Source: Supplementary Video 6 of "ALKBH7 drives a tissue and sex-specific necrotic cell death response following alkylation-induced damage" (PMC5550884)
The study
The authors reduce or remove ALKBH7, a mitochondrial protein, in human and mouse cells and in mice, expose them to DNA-damaging alkylating or oxidising agents, and study how cells and tissues respond.

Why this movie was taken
It is one of six time-lapse movies of live human 293T embryonic kidney cells, with mock-treated, MMS-treated parental and MMS-treated control lines for comparison. This one shows the ALKBH7-sh2 line after 1 h in serum-free medium with 1.2 mM of the alkylating agent MMS (the Methods give 1.0 mM). The supplement writes "sh2", while the main text describes a CRISPR line called ALKBH7-sg2; they may or may not be the same line. Single panel: green fluorescence over a grey transmitted-light image. What the green reports is not stated. Methods give one image every 20 min; no clock or scale bar is visible in the two frames available.

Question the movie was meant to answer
How do the shape, attachment, number and integrity of these ALKBH7-deficient cells change, if at all, over time after MMS exposure?

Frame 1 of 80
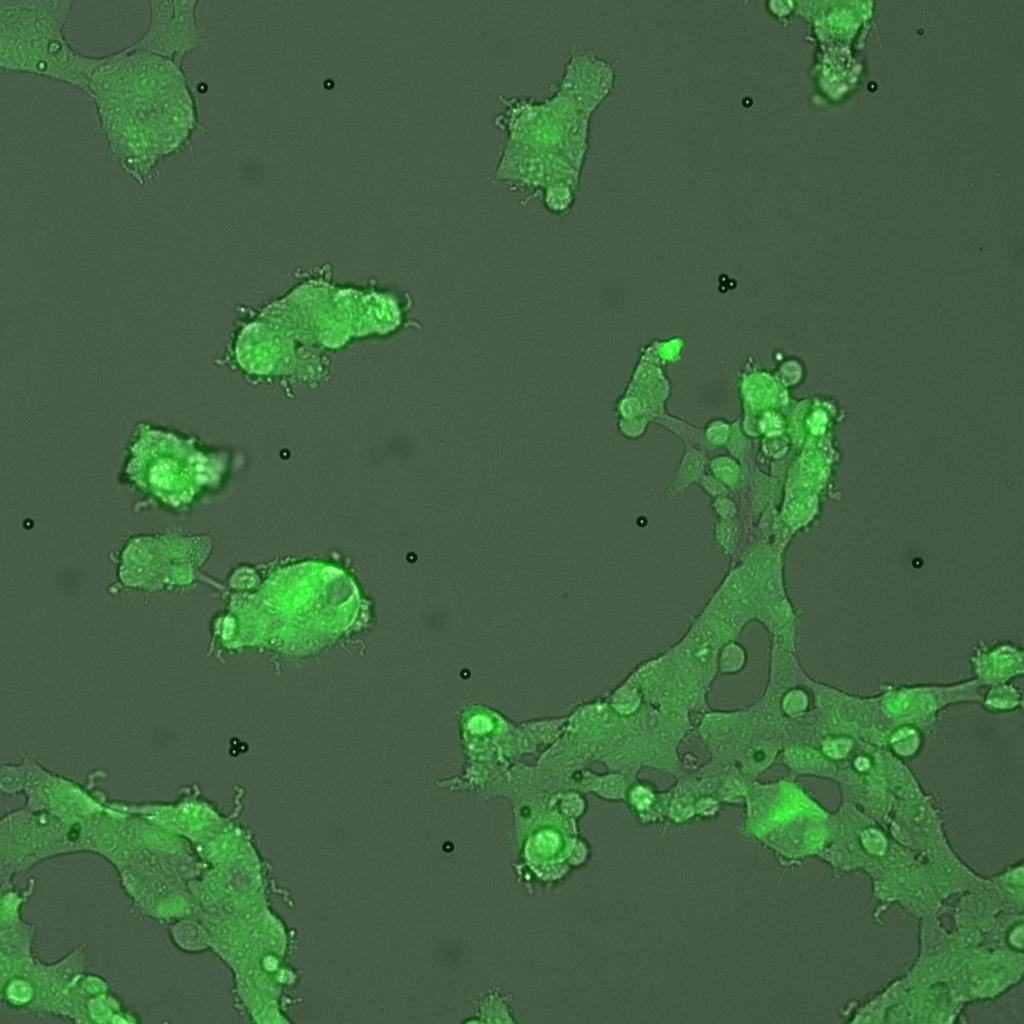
These 293T cells normally hold to the dish through rather weak integrin adhesions and to one another through cell contacts, with actin keeping them spread and ATP from mitochondria and glycolysis powering ion pumps that hold their volume. MMS methylates DNA bases. In related HEK293 cells, another alkylating agent overactivates PARP1, drains NAD and ATP and ends in necrosis (PMC3480502); in necrosis generally, cells swell and their membranes rupture. Earlier human-cell studies found ALKBH7, in mitochondria, to be required for alkylation-induced necrosis (PMC7442491). The movie tests whether cells of this line stay attached and intact after the dose.

At the start, most cells are still attached and joined, forming broad, flat, branching sheets with thin bridges between neighbours. The unidentified fluorophore fills cell bodies; if it is a soluble cytosolic protein, its retention argues that most membranes are sealed. Some cells look less settled: small islands are compact and brighter, probably because they are thicker, and short, curled processes fringe their edges, perhaps retraction fibres or filopodia. Round bodies on and beside the sheets could be mitotic cells, loosely attached cells or large blebs. Mock-treated 293T cells begin with the same ragged, compact islands and round bodies, so the medium change or ordinary growth could produce them without MMS.

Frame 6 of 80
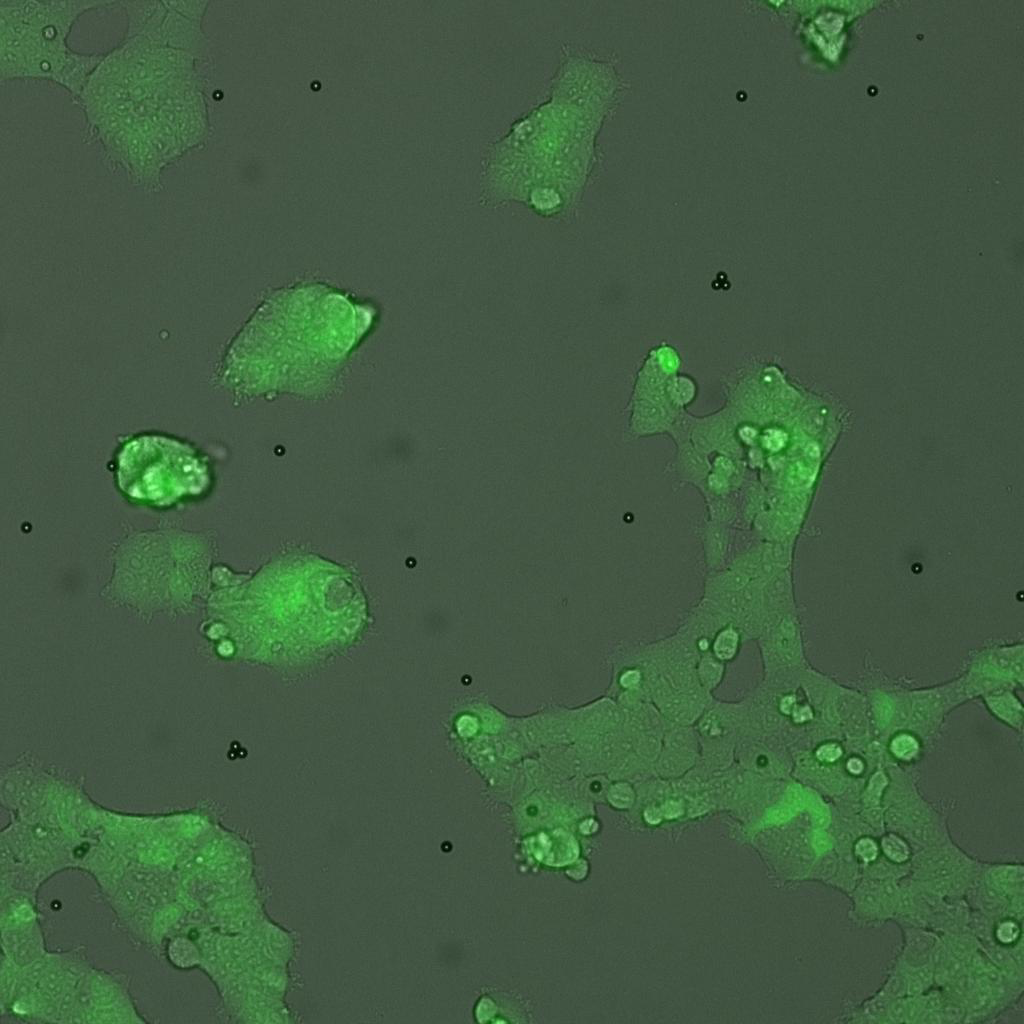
Over roughly 100 min at the stated frame interval, most cells re-spread rather than detach, and a few finish dividing. The curled processes fringing the islands largely disappear over the first few frames, thin, finely fringed margins then advance, and the area the cells cover rises by about 8%. Neighbouring cells also widen their bridges and close small gaps in the branching sheets. This probably reflects renewed actin-driven protrusion and new integrin adhesions, which require ATP, so a general energy collapse looks unlikely so far.

Round cells split into two similar lobes in the lower-left sheet by frame 2, on the lower margin of the main sheet by frame 3, and on the larger of the two tethered islands by frame 6, there after one ragged, blebbing frame. These cells were probably already in or near mitosis at treatment. The compact bright island above the tethered pair is an exception: its cells pull in their ragged edge and stay rounded, probably poorly attached or stressed.

The fluorophore dims by about a fifth, more than this spreading accounts for, so bleaching or a lamp change probably contributes. Mock-treated cells also lose their ragged edges and dim, so recovery from the medium change is enough to explain this phase, and MMS injury may still emerge later.

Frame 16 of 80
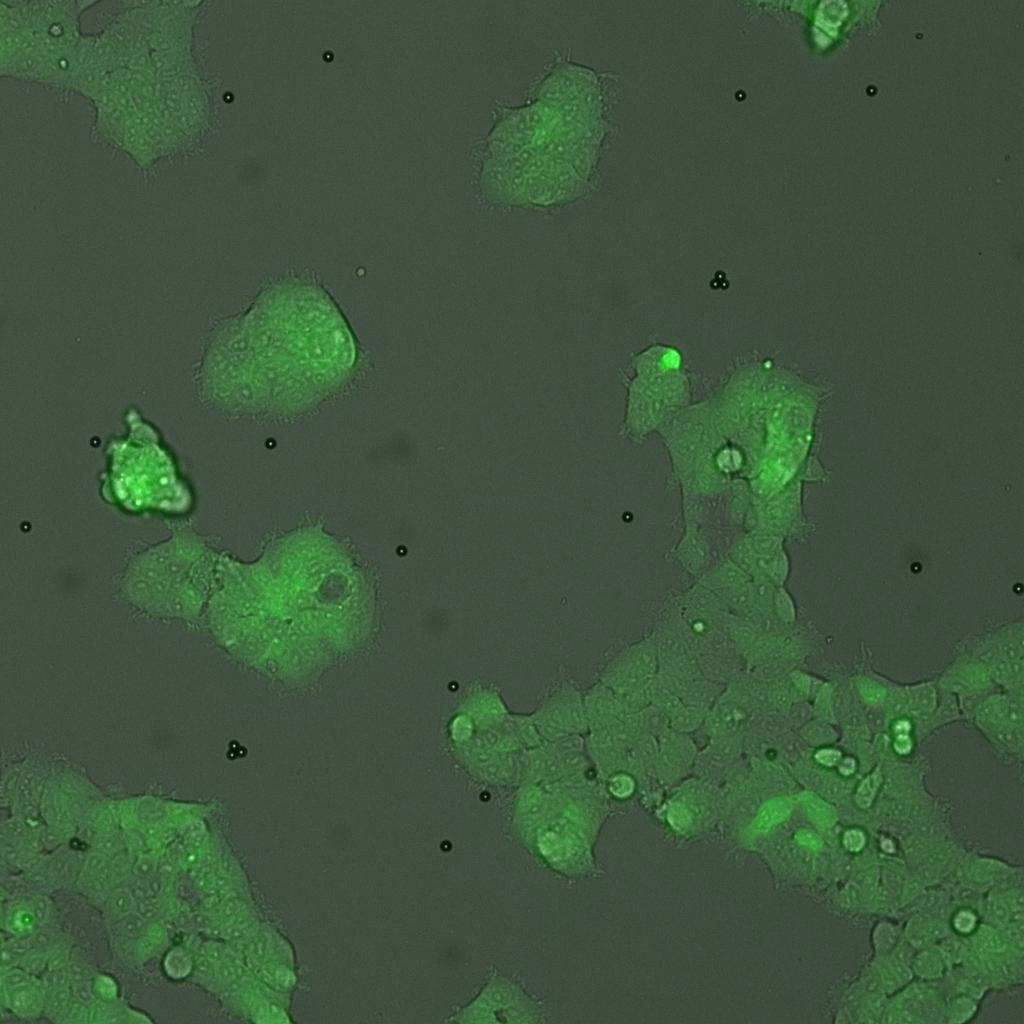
Over about 200 more minutes, most cells continue to recover. The two tethered islands meet along a broad contact, the main sheet closes a gap near its centre, and the blebbed cluster below it smooths and spreads, probably through actin-driven spreading and cadherin adhesion. The newly divided cell on the larger island flattens into its margin by frames 9-11. Most of the round bodies on the upper branch disappear, leaving one sphere.

In the right part of the main sheet, a large sphere elongates at frame 13, bulges raggedly on either side of a waist at frame 14 and becomes two similar lobes by frames 15-16, which is probably cytokinesis. It had been round for about 4 h, long for mitosis; damaged DNA delaying mitotic exit is one guess, loose attachment another. Near it, a smaller round cell breaks into a cluster of bodies by frames 9-10 and has lost most of its fluorophore by frame 16, so it is probably dying.

The compact island remains rounded and pushes out lobes while retaining fluorophore. At about 5 h there is no widespread injury here, whereas MMS-treated parental and control-sh cells are starting to draw in their sheets and roughen at the same time. These are single fields, but the difference fits protection by ALKBH7 loss.

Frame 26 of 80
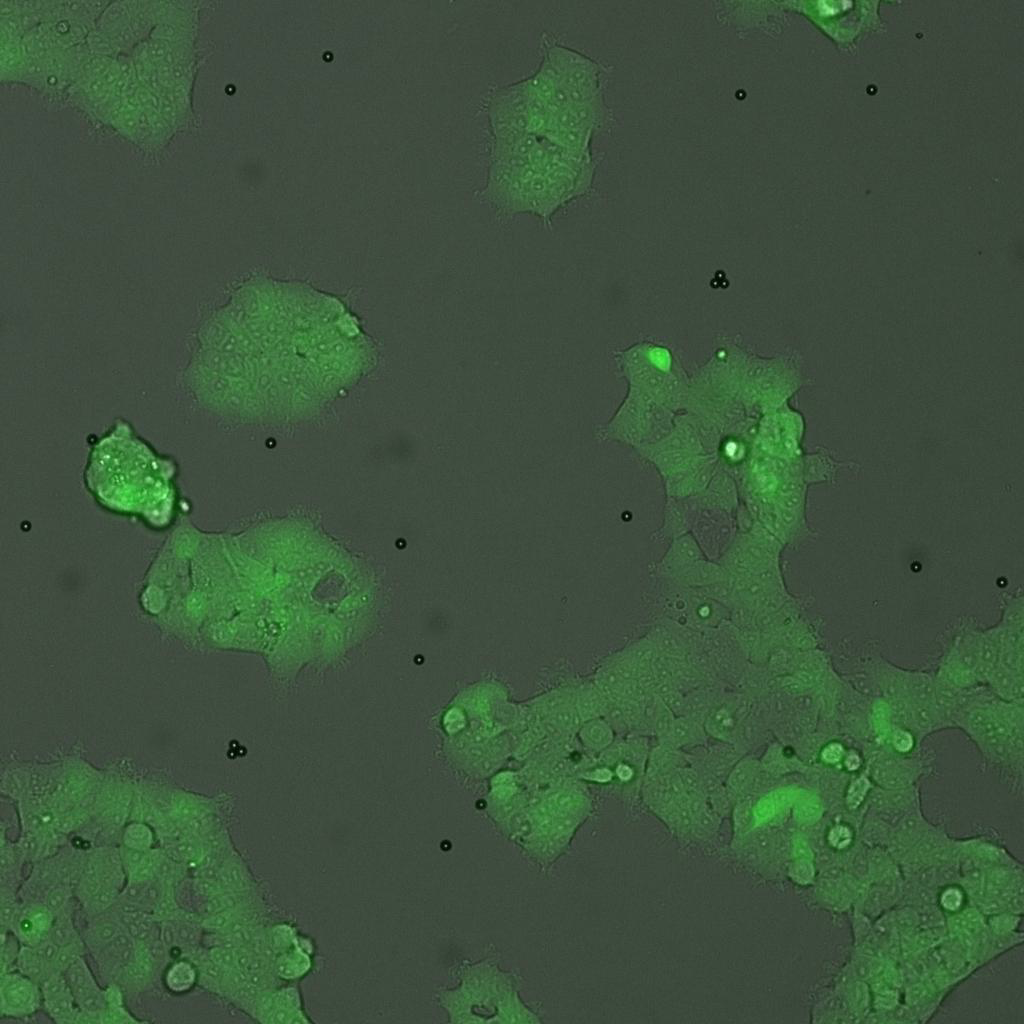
Most cells still hold volume and adhesion about 8 h into the recording, and several divide while at least one dies. A ball on the inner margin of the lower-left sheet elongates at frame 21, is two similar balls by frame 22 and flattens by frames 25-26. Round cells at the right margin of the main sheet (frames 22-24) and on its lower margin (frames 23-26) bleb for one frame and become two bodies. Dividing cells lose actomyosin from their poles as the spindle elongates (PMC8490981), which probably explains the brief blebbing. Blebs on the round island's edge at frames 22-24 may be another division. The earlier doublet stacks into one smaller sphere by frame 18, so a daughter may lie beneath it or the furrow may have regressed.

In the formerly tethered island, now one continuous sheet, a cell brightens at frame 20, breaks into bright globules by frames 21-23 and dims to small refractile remnants by frame 26, while its neighbours stay flat. This is probably apoptosis followed by engulfment. The sphere on the upper branch also shrinks and brightens, perhaps condensing. The compact island sheds small fragments but keeps its fluorophore.

MMS-treated control cells are by now covered in blebs, so the scattered damage here is strikingly mild.

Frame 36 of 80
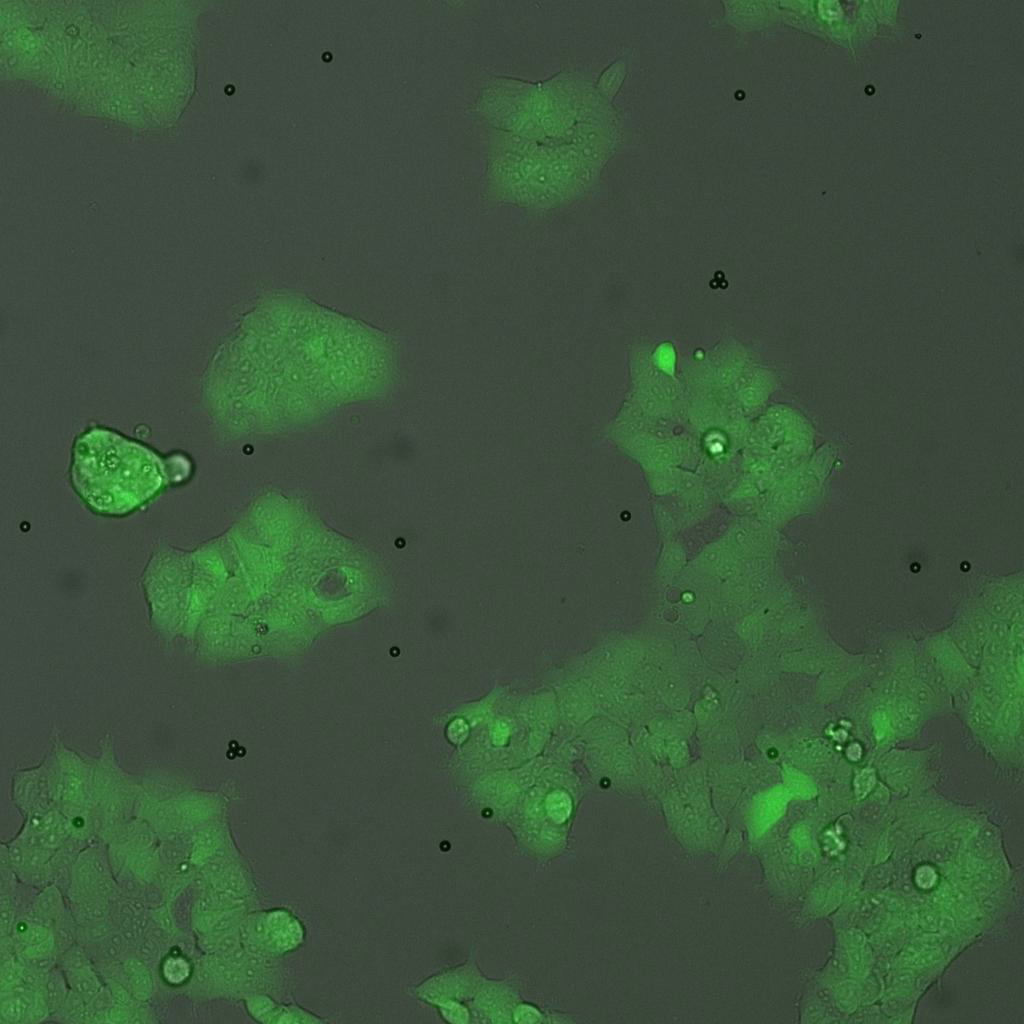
Nearly 12 h in, the population still holds together while single cells round, bleb or divide. In the right part of the main sheet, one round cell sprouts a cluster of small bodies between about frames 28 and 33, and another, round since the start, does so abruptly at frame 35. Neighbouring cells stay flat and keep their fluorophore, so this is local rather than a shared energy collapse. Caspase-driven apoptosis is possible, but blebbing can also accompany exit from a long mitotic arrest, and no death marker separates them.

Most rounding is not terminal. The two bodies on the lower margin of the main sheet flatten by frames 27-28, as daughter cells would. A round cell at its right margin becomes two lobes by frames 30-31 and flattens by frame 33, probably another division. At the edge of the formerly tethered island, a round cell becomes lobed by frames 27-29 and flattens by frame 31; division or recovery from blebbing could explain this. The thick patch on the upper branch spreads too.

The compact island smooths but extrudes a pale sphere on a narrow neck, perhaps a large bleb or a cell that has lost fluorophore. Its main body stays bright, so any rupture is local. Cells of the MMS-treated control lines are largely rounded and blebbed by this time.

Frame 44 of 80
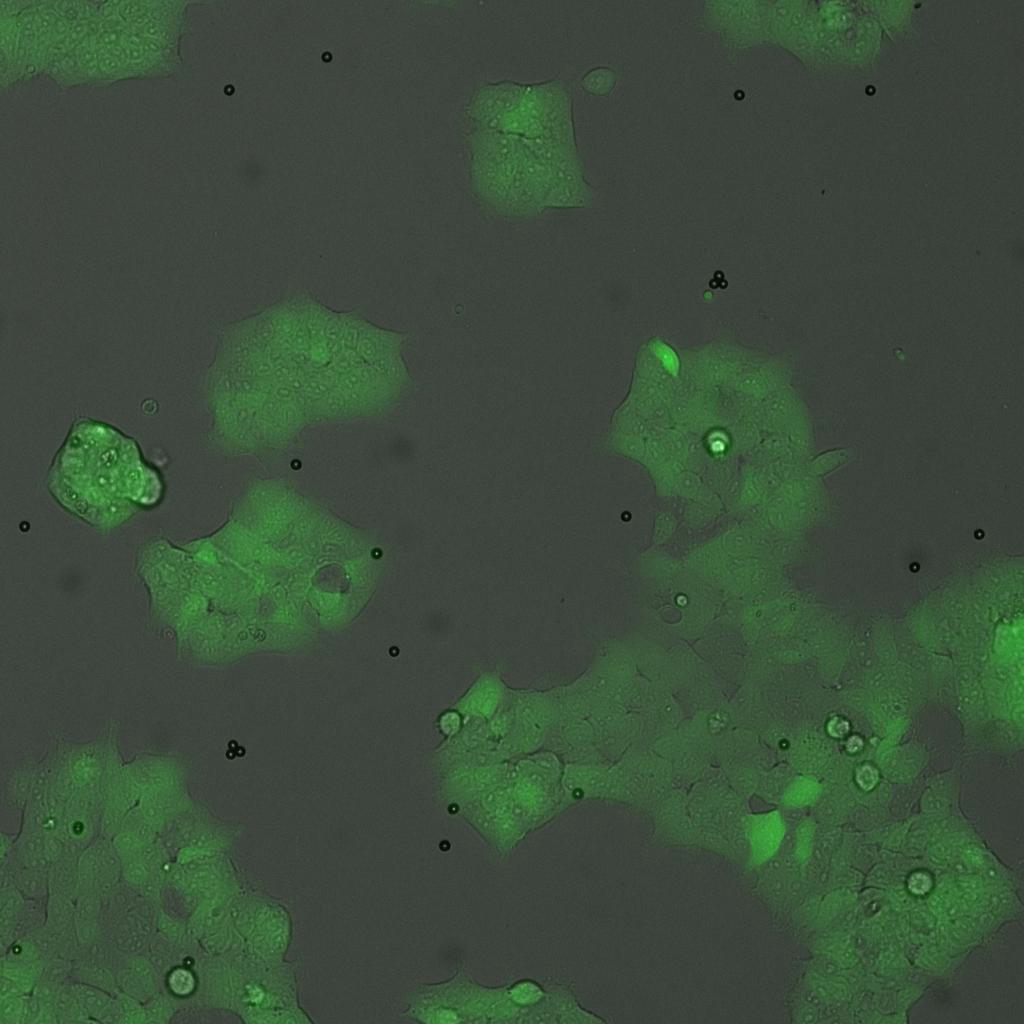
Around 14 h in, the cells are mostly reversing blebbing and rounding rather than dying. In the right part of the main sheet, the lower cluster of small bodies draws into one ball by frames 40-41 and is no longer visible as a ball by frame 43, probably having flattened, while the upper cluster consolidates into a smooth sphere. Actomyosin-driven blebbing, reversed as the cortex reattaches to the membrane, fits this better than apoptotic fragmentation; the lower cell had been round for over 11 h, so it may have left mitosis without dividing. Engulfment of it remains possible. The bright round cell at the lower tip of the same sheet becomes two adjoining lobes by frame 38 and flattens by frame 41, probably a division. The bright bulge on the lower-left sheet flattens more slowly.

The compact island takes its pale sphere back as a broad, fluorophore-containing lobe by about frame 40 and becomes more angular, suggesting renewed adhesion.

Cells also move within the sheets: two bright neighbours separate, and a spindle cell leaves the small upper island. Such remodelling needs ATP, arguing against general energy collapse, but a few spheres remain rounded.

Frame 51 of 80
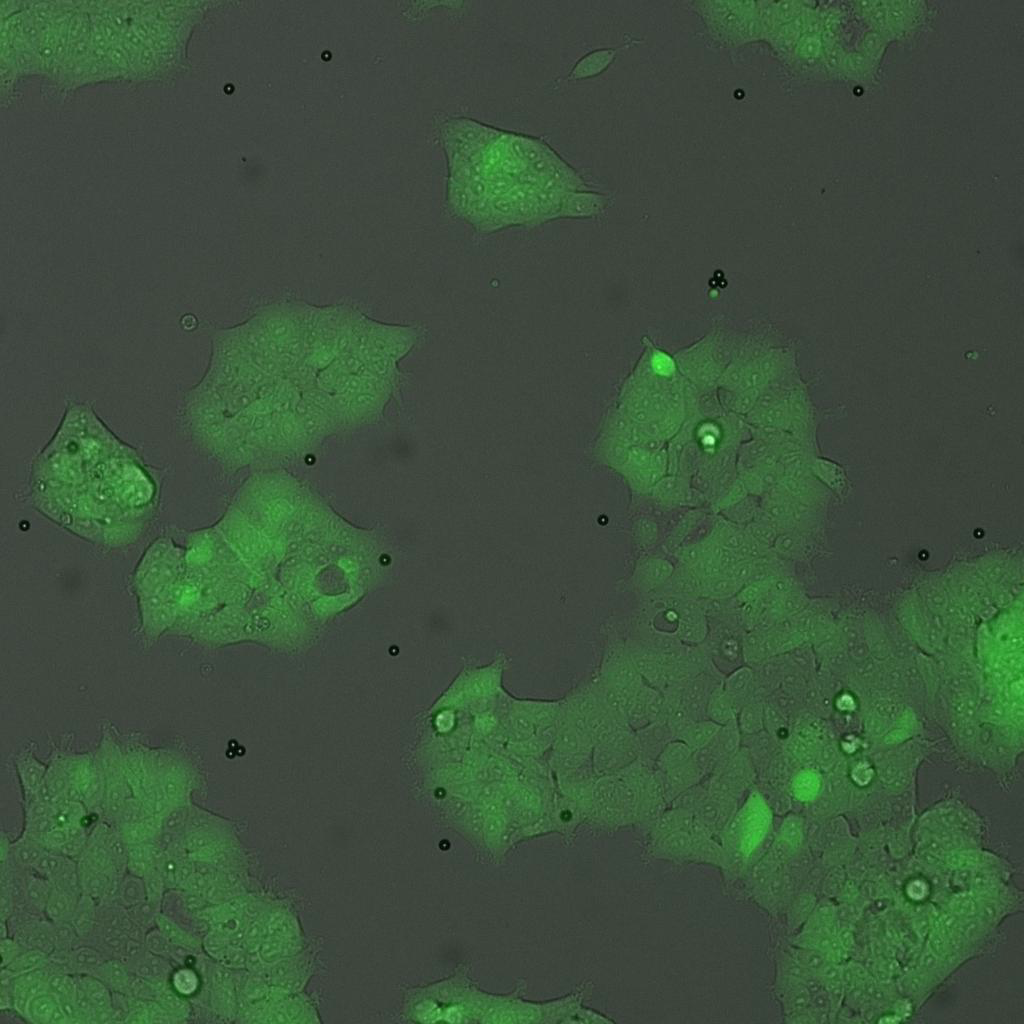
About 16.7 h in, most cells remain attached and mechanically active, and the most stressed group keeps recovering. The compact island draws its lobe back into its body, then flattens into a broader shape with concave, anchored edges, probably as new integrin adhesions resist actomyosin tension. This supports reversible blebbing over rupture. The small upper island gradually contracts on one side and draws out a tail, while its escaped spindle cell moves farther off and sharpens at both ends. The two islands beside the compact one extend toward each other until only a narrow gap remains.

A few cells go the other way. One bright cell in the right part of the main sheet becomes a smooth ball by frames 50-51, and another on the upper branch rounds by frame 51, leaving a thin process, probably a retraction fibre. Both keep their fluorophore, so mitotic rounding, stress or early death all remain possible. The uppermost of three clustered spheres shrinks and brightens, more consistent with condensation than swelling necrosis.

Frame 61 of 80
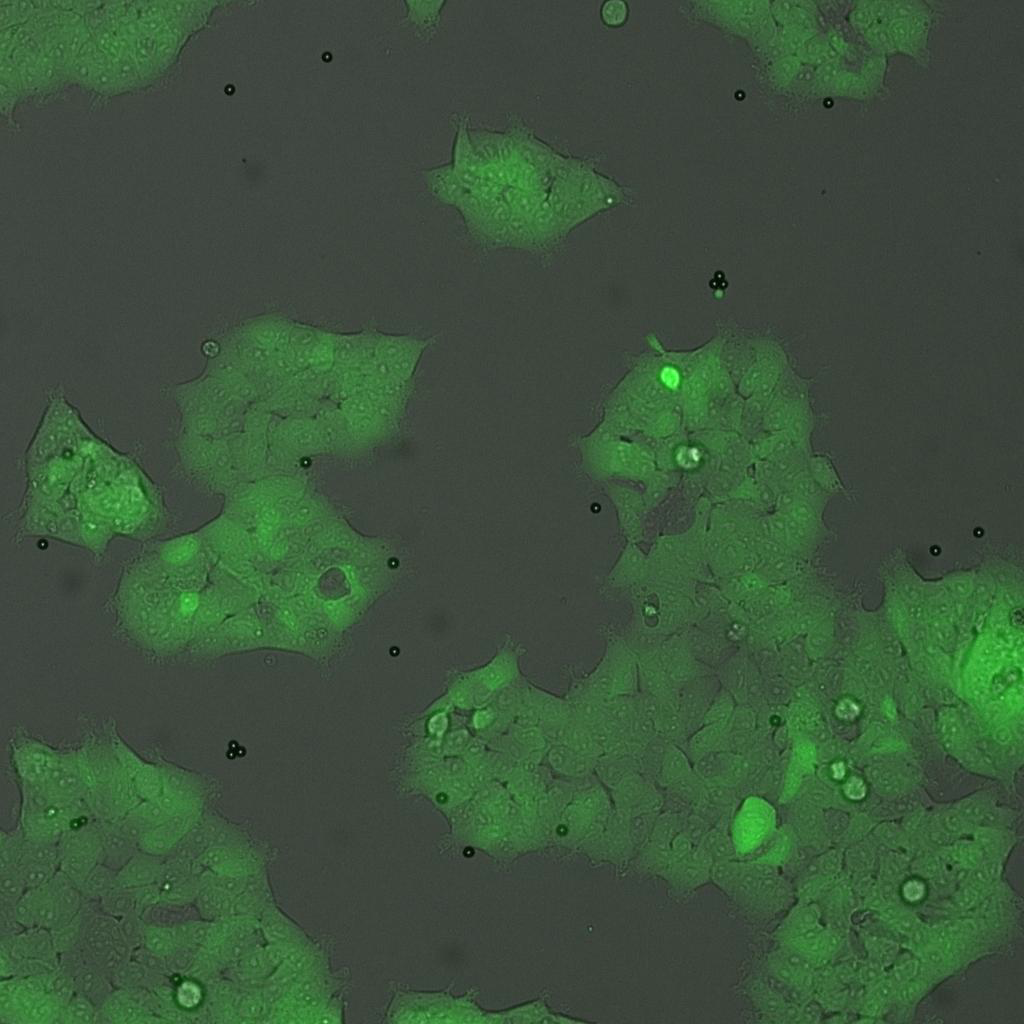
By about 20 h, cells are still completing division. The smooth ball in the right part of the main sheet pinches into two similar, fluorophore-filled lobes by frame 54, and these separate and flatten by frames 56-61, so mitotic rounding now explains it best. Its roughly 80 min of rounding is close to an ordinary mitosis. Completing cytokinesis requires ATP and argues against permanent arrest in that cell, though its DNA could still be damaged. Its bright neighbour then rounds into a large oval, perhaps entering mitosis.

The rounded cell on the upper branch leaves its process behind and stays small and bright without splitting, so it is probably poorly attached or condensing rather than dividing. The solitary spindle cell rounds, re-elongates and rounds again, which suggests unstable adhesion.

Two neighbouring islands join through a broad bridge by about frames 53-55, and the small upper island re-spreads. On the upper branch, an area poor in fluorophore widens, but transmitted light shows nucleated cells in it, so the branch is not tearing open; these are probably cells that express little reporter, or that have leaked it. The uppermost clustered sphere is now larger and paler, weakening my condensation reading.

